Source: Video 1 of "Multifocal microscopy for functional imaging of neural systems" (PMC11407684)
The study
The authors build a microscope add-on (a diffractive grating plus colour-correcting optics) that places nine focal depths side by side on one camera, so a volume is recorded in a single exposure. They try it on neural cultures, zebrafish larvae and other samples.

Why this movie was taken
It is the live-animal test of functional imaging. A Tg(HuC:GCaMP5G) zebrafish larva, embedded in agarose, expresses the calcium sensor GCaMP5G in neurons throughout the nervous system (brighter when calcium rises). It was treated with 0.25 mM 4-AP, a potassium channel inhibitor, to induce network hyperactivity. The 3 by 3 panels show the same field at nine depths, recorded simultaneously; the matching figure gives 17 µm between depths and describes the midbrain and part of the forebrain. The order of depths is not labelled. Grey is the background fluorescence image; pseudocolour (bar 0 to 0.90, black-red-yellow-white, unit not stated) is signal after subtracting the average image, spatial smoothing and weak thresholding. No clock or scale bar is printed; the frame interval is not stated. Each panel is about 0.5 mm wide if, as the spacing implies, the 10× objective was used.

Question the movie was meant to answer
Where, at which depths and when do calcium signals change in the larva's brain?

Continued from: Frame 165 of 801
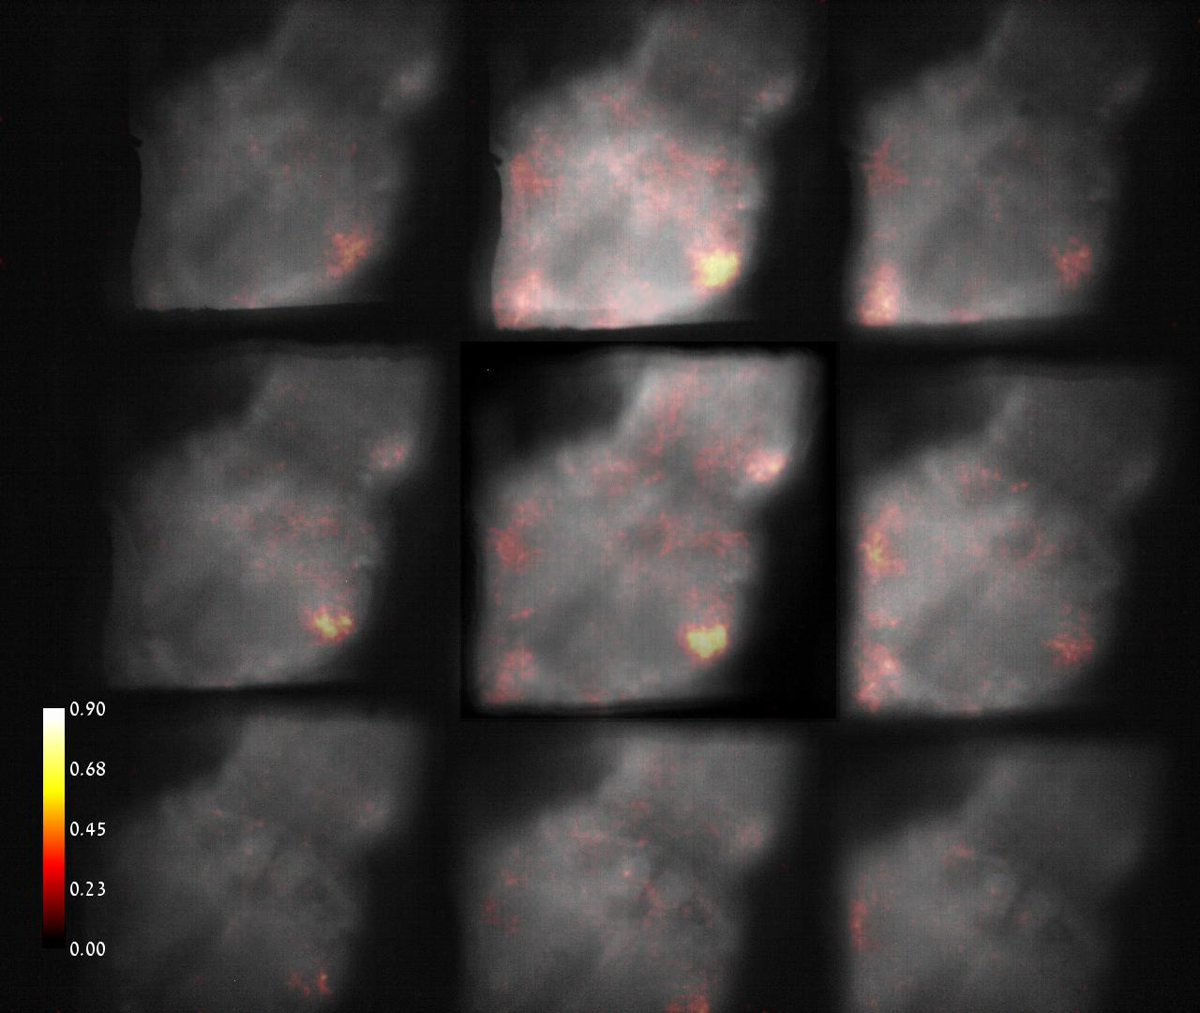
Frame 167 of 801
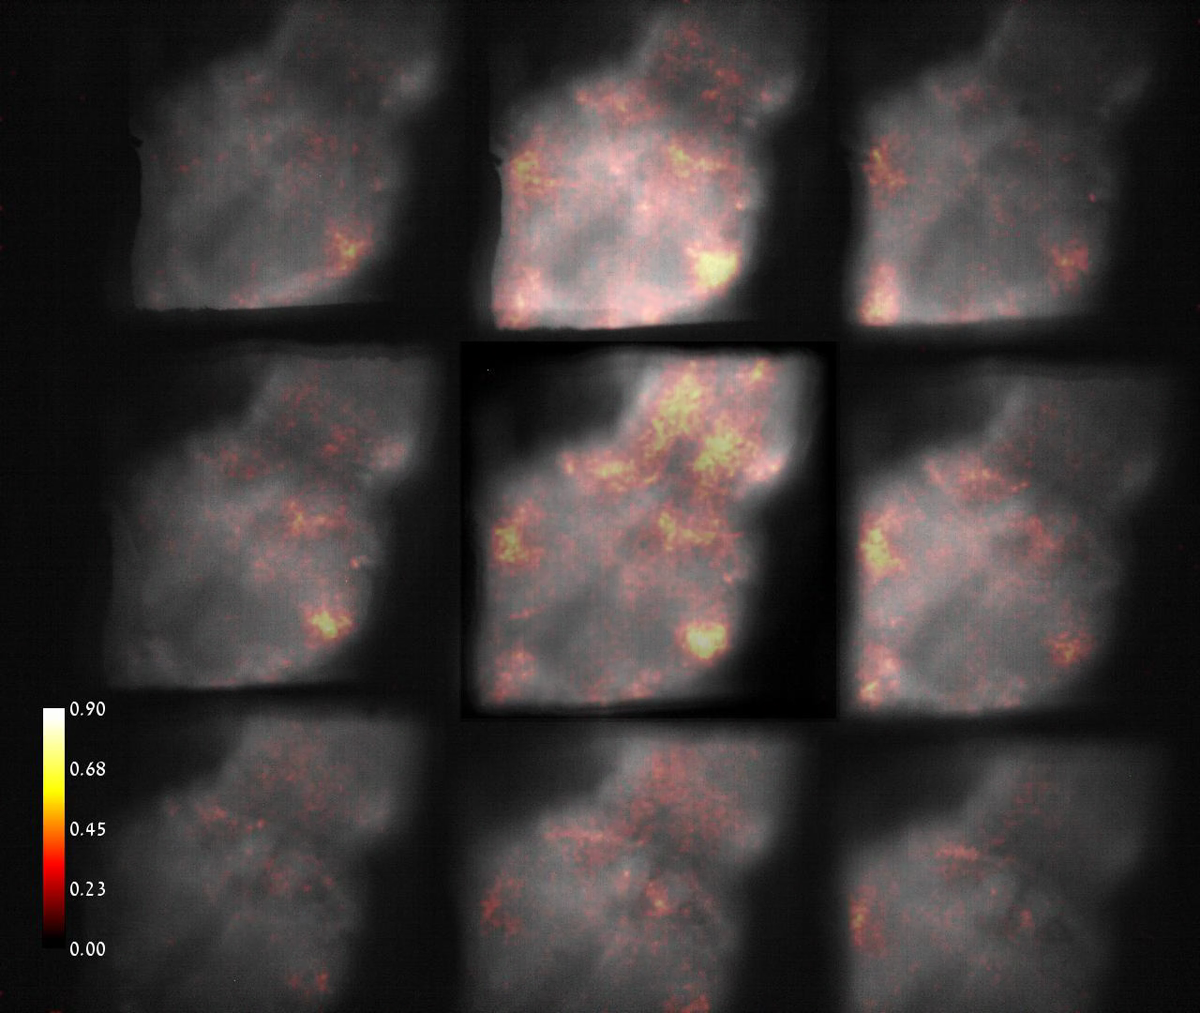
The brain tips from weak, scattered recruitment into a second large burst, this time engaging the forebrain and both sides of the midbrain almost together. Within two frames, calcium rises steeply in two forebrain territories flanking a dimmer core, perhaps the two hemispheres, and in patches on either side of the midbrain near the constriction. Most of these sites were faintly active at frame 165. They had also fired weakly together about ten frames earlier and then nearly stopped, so that event was a failed or partial attempt rather than a steady build-up. Their neurons were probably still near threshold, and recurrent excitation, strengthened by 4-AP, then drove them to fire together. Such near-simultaneous ignition favours long-range connections or a shared input over slow local spread.

The lateral midbrain focus barely changes, so this is not uniform brightening; it may have helped trigger the burst, but timing alone cannot show that. Forebrain signal is again strongest at one depth, though that panel's brighter baseline may exaggerate the difference.

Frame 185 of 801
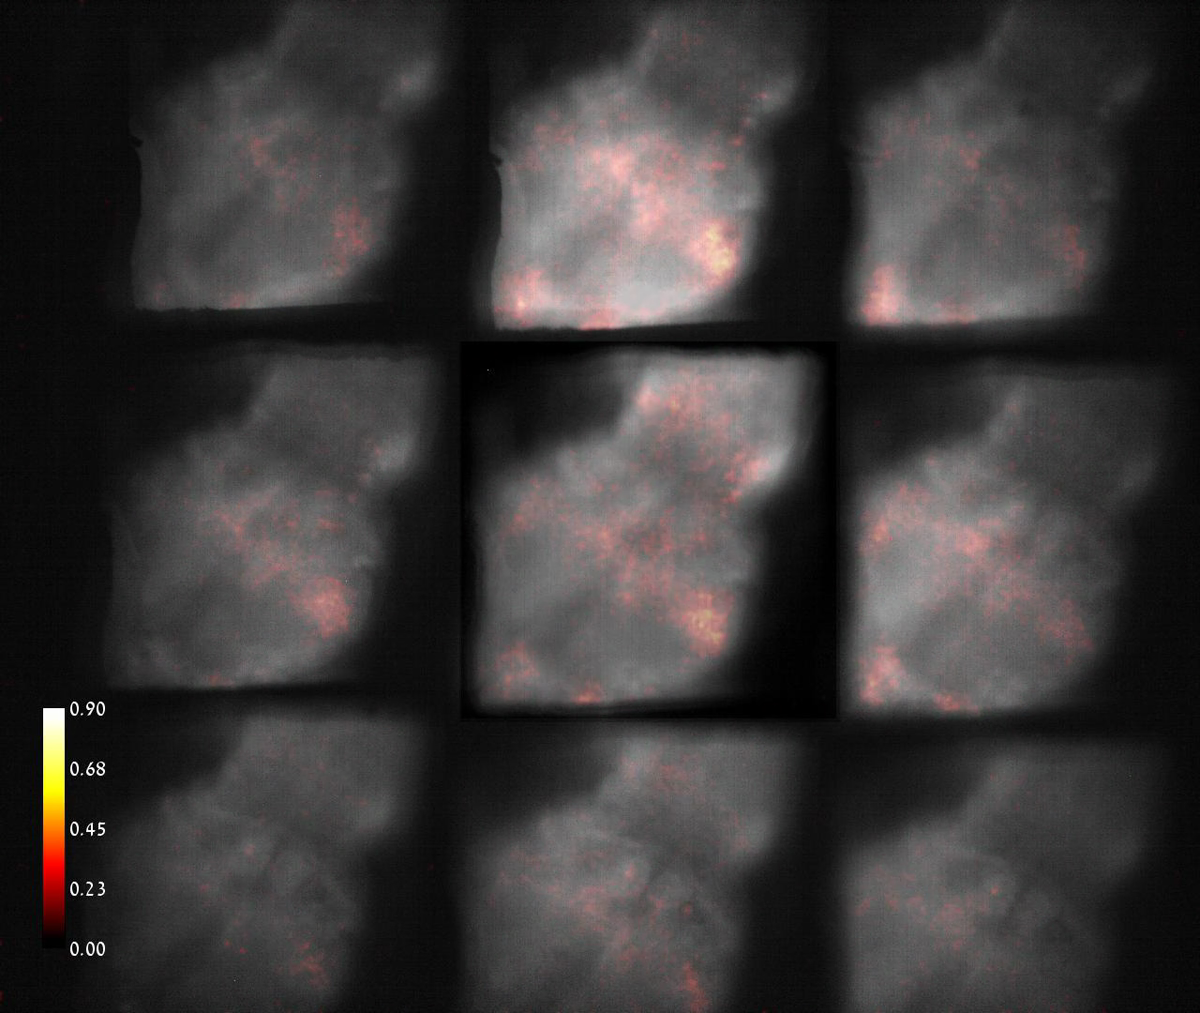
The second burst peaks in the forebrain, then collapses, leaving weak activity in the midbrain. Through frame 175, with a brief dip at frame 171, the two forebrain territories grow and nearly join around their dimmer core, consistent with recurrent excitation recruiting neighbouring neurons. From frame 176 both shrink inward, and by frame 185 forebrain calcium is only slightly above average. The fall from three quarters to one quarter of peak takes about six frames, only slightly longer than in the first burst, so the two probably ended in a similar way, through inhibition, transmitter depletion or channel inactivation while pumps cleared calcium.

The midbrain sites end separately. The long-active lateral focus stays strong until frame 173 and falls to a low near frame 181. The opposite side peaks earlier, at frame 169, then declines through a smaller marginal patch that lasts until about frame 182. Local circuits thus partly escape the shared rhythm.

At frame 185 the lateral focus has brightened again at several depths, with weak activity reaching inward. This may be a local restart, as after the first burst, but it is still small.

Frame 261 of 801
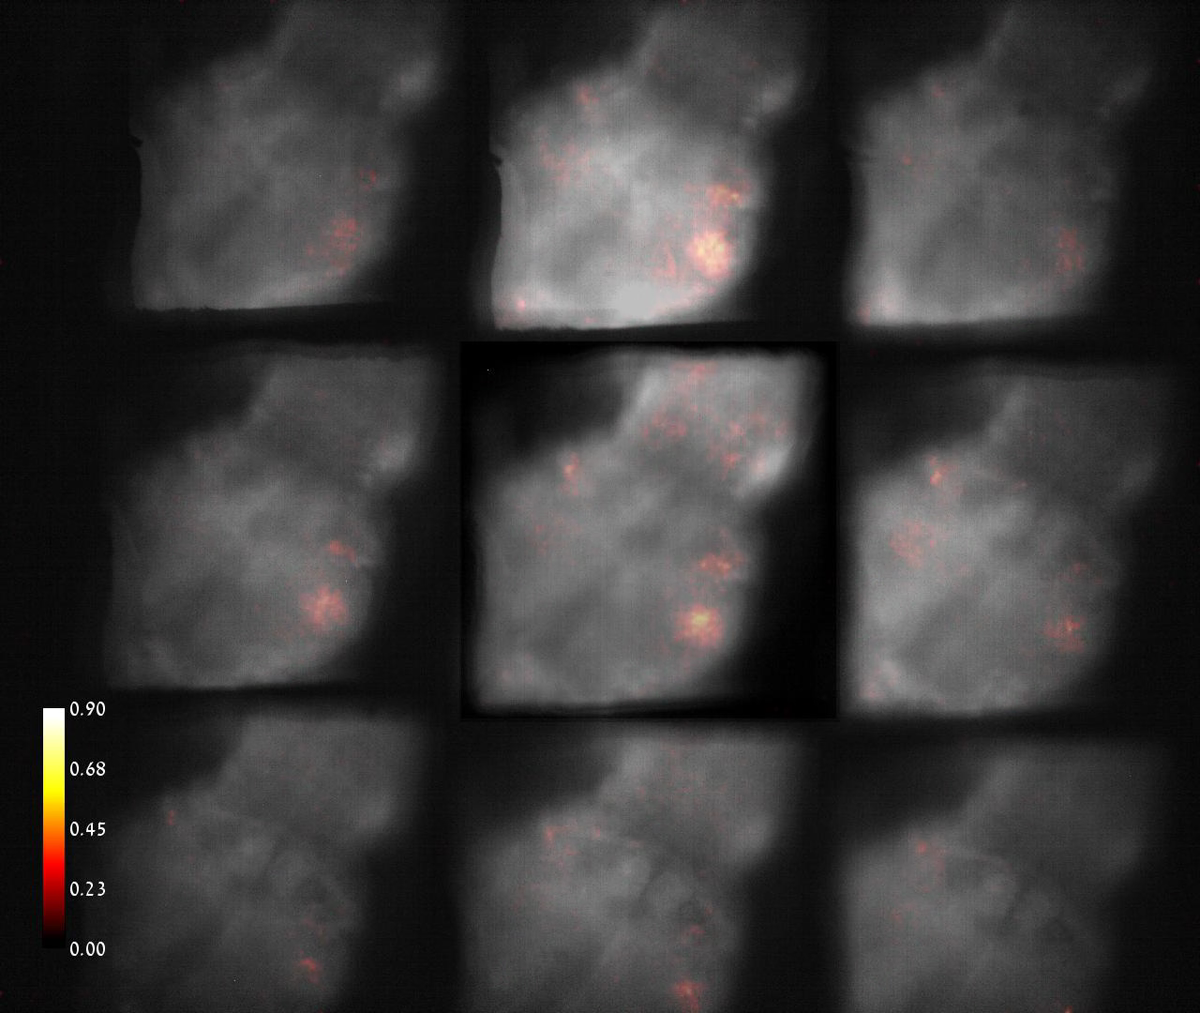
The brain moves from a brief forebrain echo of the second burst into separate, short local events. By frame 198 the two forebrain territories have relit around the same dim core, most strongly at the same depth as before, so their circuits had recovered quickly enough to fire again. The midbrain's lateral focus instead fades, so its restart at frame 185 did not develop.

By frame 210, with the forebrain nearly quiet, a compact group on the midbrain's opposite side fires intensely; it is gone by frame 223, when most of the tissue is near average. Weak patches return on that side and form an inward strip by frame 248, alongside an intense focus at the field's edge and a small forebrain group. By frame 261 the edge focus is silent, and the long-active lateral site has reignited with a patch nearer the constriction.

Repeated use of the same sites suggests persistent excitable hubs under 4-AP, while inhibition or incomplete recovery probably keeps each event local.

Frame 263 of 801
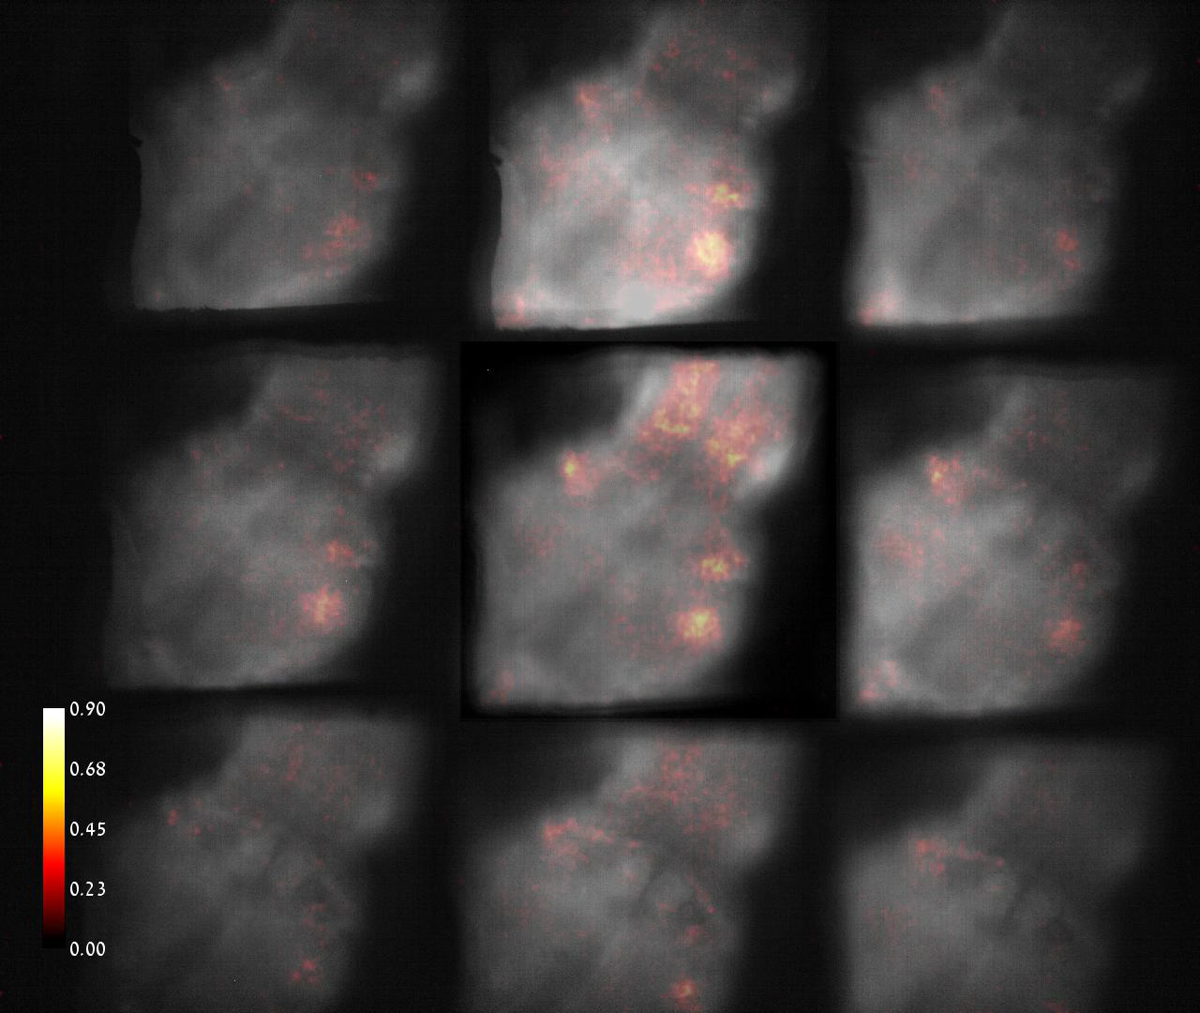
The brain ignites a third large burst, with the forebrain and sites on both sides of the constriction firing almost together. Within two frames, calcium climbs steeply in two forebrain territories around the same dim core, again strongest at the same depth. Faint foci already marked these sites at frame 261, so their neurons were probably near threshold until recurrent excitation recruited the rest.

As at frame 167, the lateral midbrain focus was already active and barely changes. This repeated order makes it a plausible trigger, though a common input could prime both regions. Weak calcium rises also spread inward from that focus and at the midbrain's far corner, so recruitment extends beyond the main sites.

At two depths, a thin line of signal runs inward from the constriction group opposite the lateral focus. It may be active axons in a tract, although slight tissue movement along an edge could look similar.

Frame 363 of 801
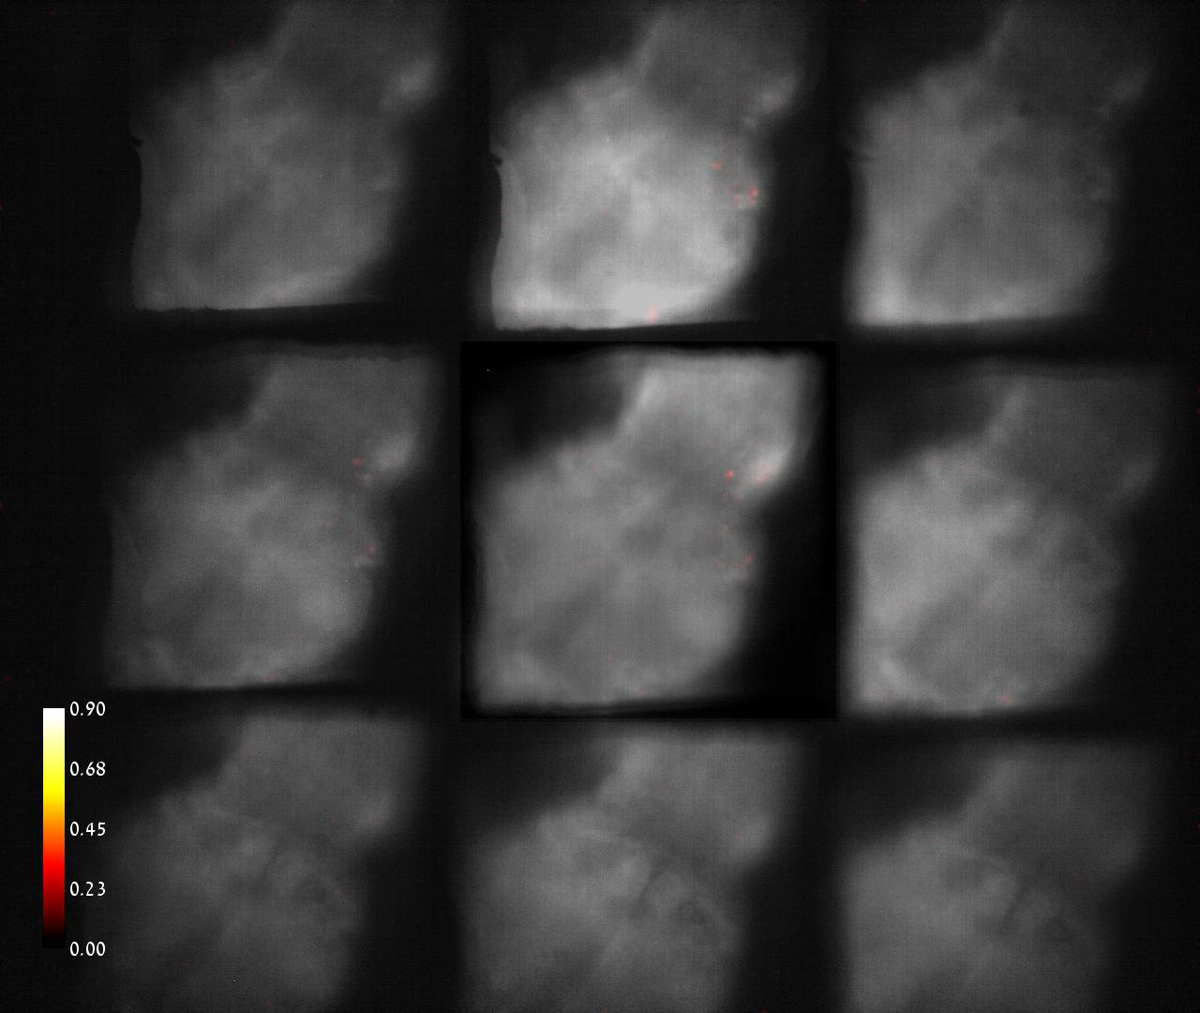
The third burst gives way to the longest lull so far, broken by one weaker event that engages the same forebrain territories. After a small rebound near frame 276, forebrain calcium is back near average by frame 280, while the midbrain's lateral focus lingers faintly, vanishes by frame 296 and glows weakly again at frame 313. After such widespread firing, depleted transmitter, inactivated channels or lasting inhibition probably leave the neurons hard to recruit.

From about frame 341 both forebrain territories relight around the dim core, building over some eight frames to a peak near frame 349, with activity on both sides of the constriction, but by frame 363 they are almost quiet again. The lateral focus was silent at frame 330 and only faint at 346, so strong firing there is not needed to engage the forebrain, which weakens its case as trigger. The slower onset, compared with the two-frame ignitions before, suggests less synchronous recruitment. The forebrain's larger events are roughly 85 frames apart, but weaker ones near frames 66, 155, 198 and 249 fall between them, so no regular rhythm is established.

The small points persisting along the margin may be a few active neurons or slight tissue movement at bright edges.

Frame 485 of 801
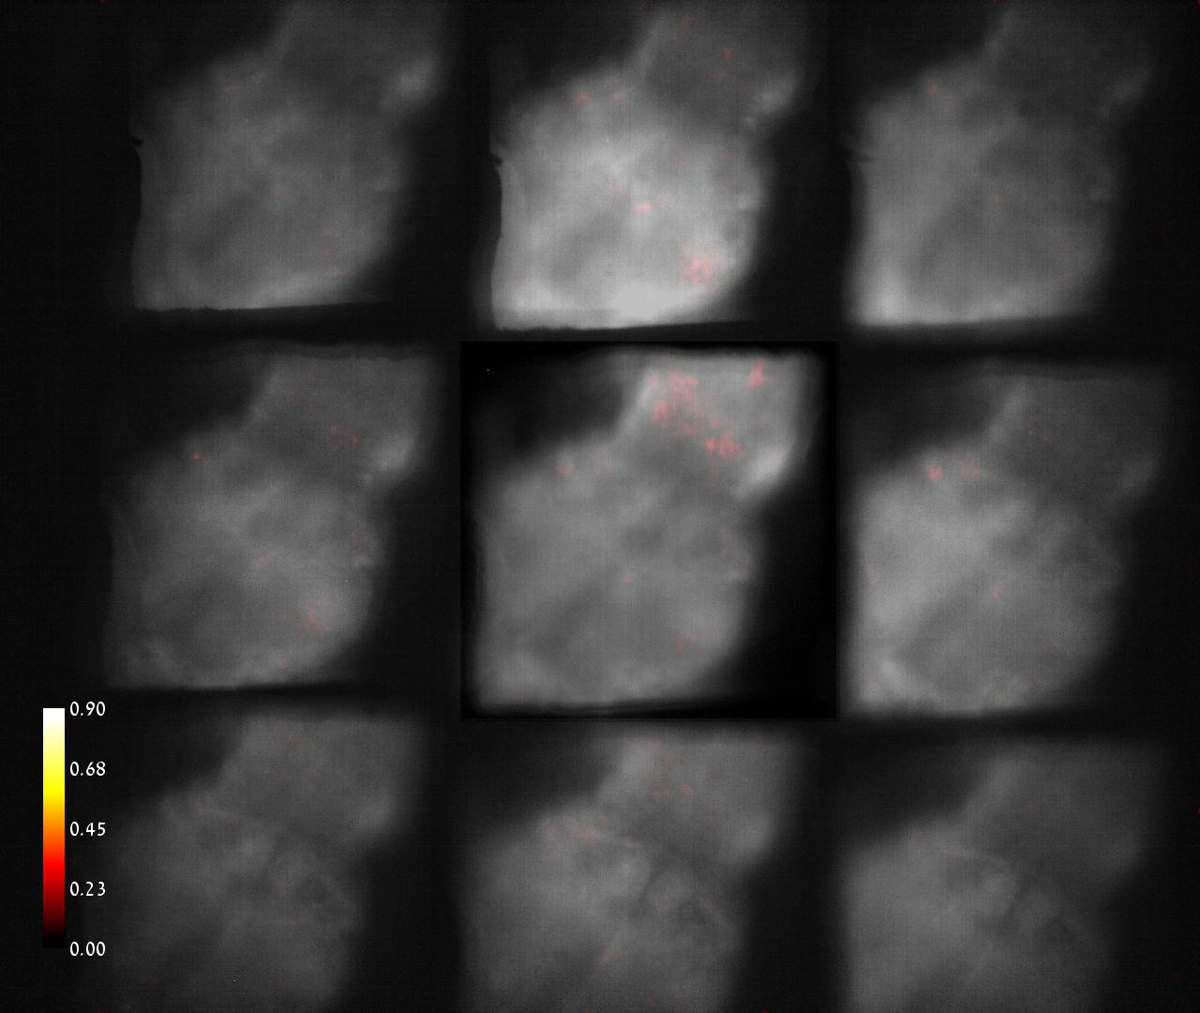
The brain ends its lull with a fourth large burst in the forebrain, followed by weaker events in different places, then a long silence. At frame 365 calcium rises in both forebrain territories and on both sides of the constriction, about fifteen frames after the preceding forebrain event. It grows to a peak at frame 371; only then, from frames 371 to 375, do midbrain neurons at the field's edge fire, so here the edge follows the forebrain. All are nearly quiet by frame 383. A thin line beside the constriction group lights during this burst too.

Around frame 411 the forebrain fires moderately with little midbrain activity. By frame 421 the edge neurons ignite first and fire intensely by frame 424 at all six depths that include them, with a moderate forebrain response. Activity then shifts along that side to the lateral focus, which peaks near frame 429 and outlasts the forebrain. The order of recruitment thus varies: no single visible site starts every event, though activity outside the field could.

From about frame 443 to 483 the tissue is near average, consistent with inhibition or depletion. At frame 485 forebrain foci have relit around the dim core, with weak lateral midbrain and opposite-side patches.

